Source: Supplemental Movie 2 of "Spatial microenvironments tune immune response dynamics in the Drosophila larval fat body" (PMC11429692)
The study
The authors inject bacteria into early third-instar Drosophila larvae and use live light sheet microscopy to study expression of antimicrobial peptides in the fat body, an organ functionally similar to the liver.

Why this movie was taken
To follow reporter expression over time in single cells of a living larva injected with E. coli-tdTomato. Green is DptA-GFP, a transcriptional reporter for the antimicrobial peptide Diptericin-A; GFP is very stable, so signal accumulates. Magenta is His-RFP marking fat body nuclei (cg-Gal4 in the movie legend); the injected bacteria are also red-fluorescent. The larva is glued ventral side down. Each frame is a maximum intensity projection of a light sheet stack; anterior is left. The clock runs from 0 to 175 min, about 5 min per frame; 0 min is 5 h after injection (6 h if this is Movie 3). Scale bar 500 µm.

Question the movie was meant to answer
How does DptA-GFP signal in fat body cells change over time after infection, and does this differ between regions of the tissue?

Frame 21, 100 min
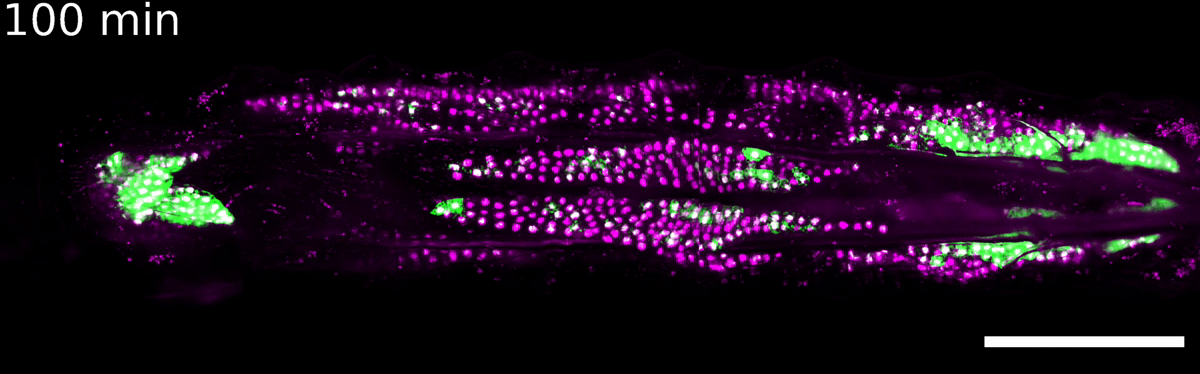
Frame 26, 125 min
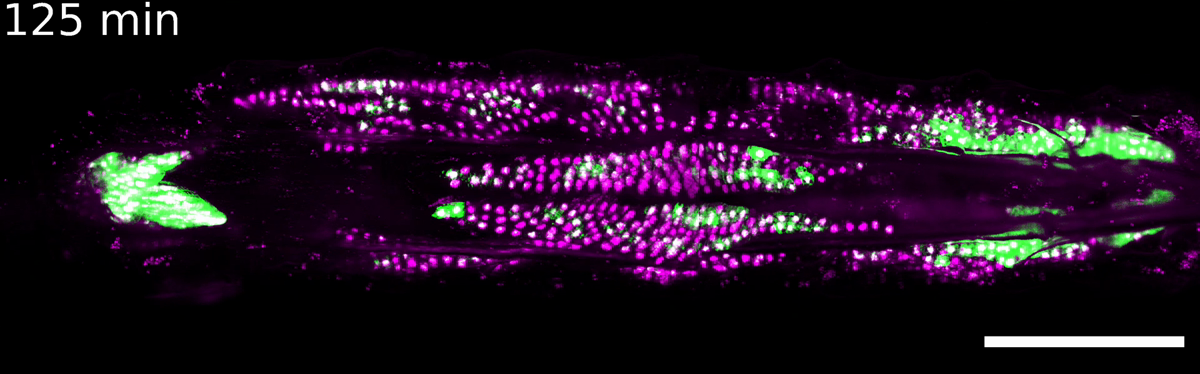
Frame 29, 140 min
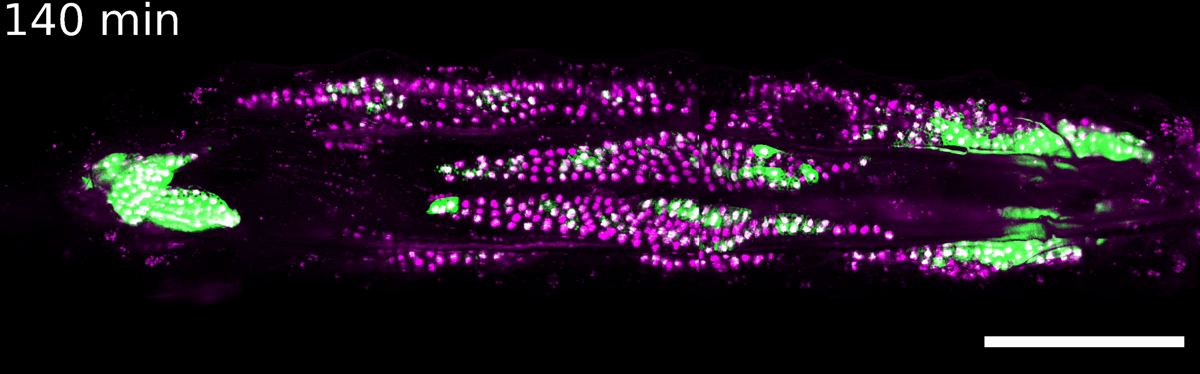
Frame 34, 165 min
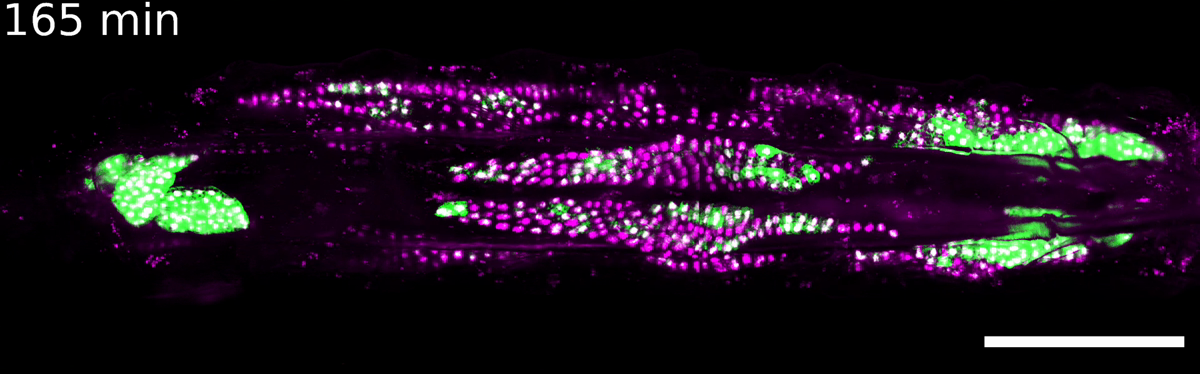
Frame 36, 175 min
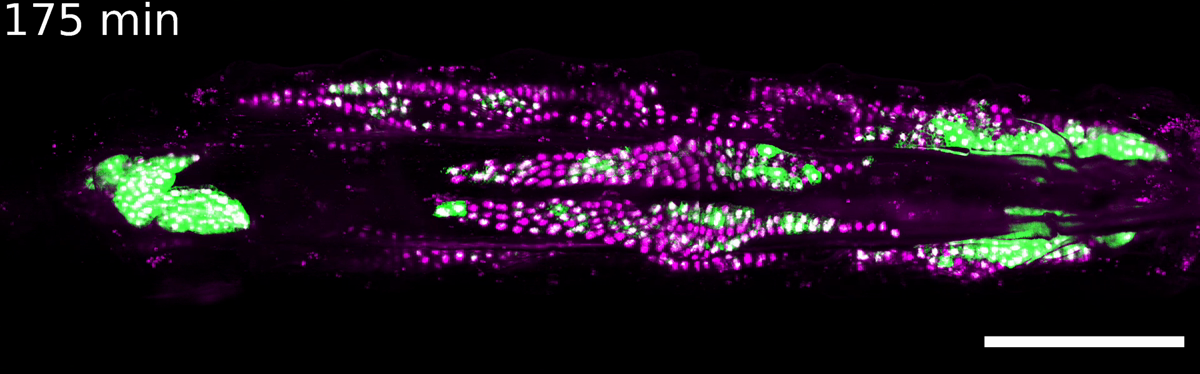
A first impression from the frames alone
Touching cells keep opposite response states for over an hour. Frames: while the larva lies still (100-120 min), weak cells brighten and about one in seven dark cells turns on, but many dark cells stay dark beside bright ones to the end. By 140-160 min only about two of 80 dark nuclei convert although positive cells still gain signal. Recruitment thus nearly stops before accumulation does. Inference: this resembles a subpopulation with a lasting threshold difference more than a slow, graded catch-up of all cells. Transcriptional bursting filtered through stable GFP remains possible.

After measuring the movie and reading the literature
Neighbouring fat cells differ in infection response strength
In the middle of one infected fly larva's fat body, 40 of 200 tracked cells stayed dark for about an hour, 31 of them near a bright cell, but the movie does not show that recruitment of new cells stops before the general slowing, and the source paper already plots a wide spread of cell rates down to zero.

Fat body cells of an infected fly larva make very different amounts of the reporter DptA-GFP. The first reader saw dark cells stay dark beside bright ones in the central lobes, thought recruitment stopped before accumulation, and suggested a subpopulation with a lasting threshold difference. No raw intensities, dose series or second challenge exist here, so a threshold cannot be tested.

The mosaic is real in this larva. Of 200 tracked central nuclei, 58 were dark at 100-120 min; 40 were still dark about 60 min later, 31 of them with a strongly positive near neighbour. Image strips show mostly intact, persistent nuclei.

The timing claim is not shown. Recruitment falls from 10 of 62 dark cells in 15 min to 5 of 47 in 20 min, but the rise of unsaturated positive cells also falls, from 1.23 to 0.33 levels per minute. The late/early ratios are 0.30 for recruitment and 0.27 for slope, with a wide interval on the difference. In the second larva, net late recruitment was zero while slope kept a quarter of its early value; this leans toward the first reader but is not significant.

A broad range of rates is my preferred reading, at about 65%. In media-2 dark cells fell from 54 to 22 of 124, and 16 of 23 persistent dark cells crept upward, though scattered light might contribute. Main-movie green is clipped at black, so 'off' means below display.

Several results speak against a simple continuum. Late levels in the main movie are not unimodal. The 40 dark cells show no collective rise while 71 of 94 positive cells do, and there are more dark cells than fits to positive cells predict. Clipping and regional differences could do this, and the trough lies at 80-120, not at the dark limit, but a distinct low-responding class keeps about 20%.

The source paper, using this movie and media-2, already reports middle-region rates continuous from zero to anterior-like, rate rather than delay as the main determinant, and the GFP caveat. It shows scattered middle expression at 24 h. Fig. S5 gives only anterior means; Fig. 5 shows low middle lobes by region. The nearest outside case is digital TLR2 signalling in mammary epithelium, where dose and lineage were tested. What is left as new is a neighbour count that follows from published traces. Cause is untested.

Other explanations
1. A distinct low- or non-responding subpopulation (the first reader's reading): about 20%. For: the four items listed as against above. Against: most persistent dark cells of media-2 creep up (16 of 23); rates in Fig. 3C have no visible gap; the trough found at 80-120 is not at the dark/positive limit of 20. A threshold was never probed.
2. Transcriptional bursting smoothed by stable GFP: about 8%. For: the authors say GFP hides fast fluctuations; 3 of 42 near-black cells did reach 40 or more. Against: rank order 0.93.
3. Tracking, overlap or depth as the whole cause: about 7%. For: some nuclei are in overlapping parts; neighbour scatter could feed the creep in media-2 (late dark level against neighbour mean rho 0.29, p=0.18), and red rose there too (122 to 158). Against: mostly clear nuclei in the strips.
Cause of the shared slowing (less stimulus, reporter turnover, ageing of the mounted larva) is untested.

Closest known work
PMC11429692 (opened): nearest; same movie, reports middle-region rates from zero upward. Left as new: only the explicit count of persistent dark cells beside bright ones, which follows from its Fig. 3B-C.
PMC12885378 (opened at selected passages): published version, same statements.
PMC7988009 (opened at selected passages): mammary epithelial cells respond all-or-nothing to TLR1/2 ligand because only some express TLR2. Same: responders beside non-responders. Differs: state shown there by dose, lineage and receptor tests; none of these exists here.
Searches returned no other single-cell live study of DptA in larval fat body.

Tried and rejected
Thresholds 5, 10, 20, 40: recruitment falls at 10, 20 and 40 in the main movie by point estimate, but no threshold separates its fall from that of the slope. Truncated lognormal and gamma fits underpredict dark cells. Offset regression too wide to use. My earlier statement of a distribution without a gap was too strong: all bins are filled, but unimodality is rejected late (the test also detected a simulated two-group control). Spatial order: similar cells cluster, Moran 0.23-0.27 (null sd 0.05) in the main movie and 0.46 in media-2, so the mosaic is not random. Frames before 21 not used for single-cell claims. The first reader's 80 nuclei were not recounted.

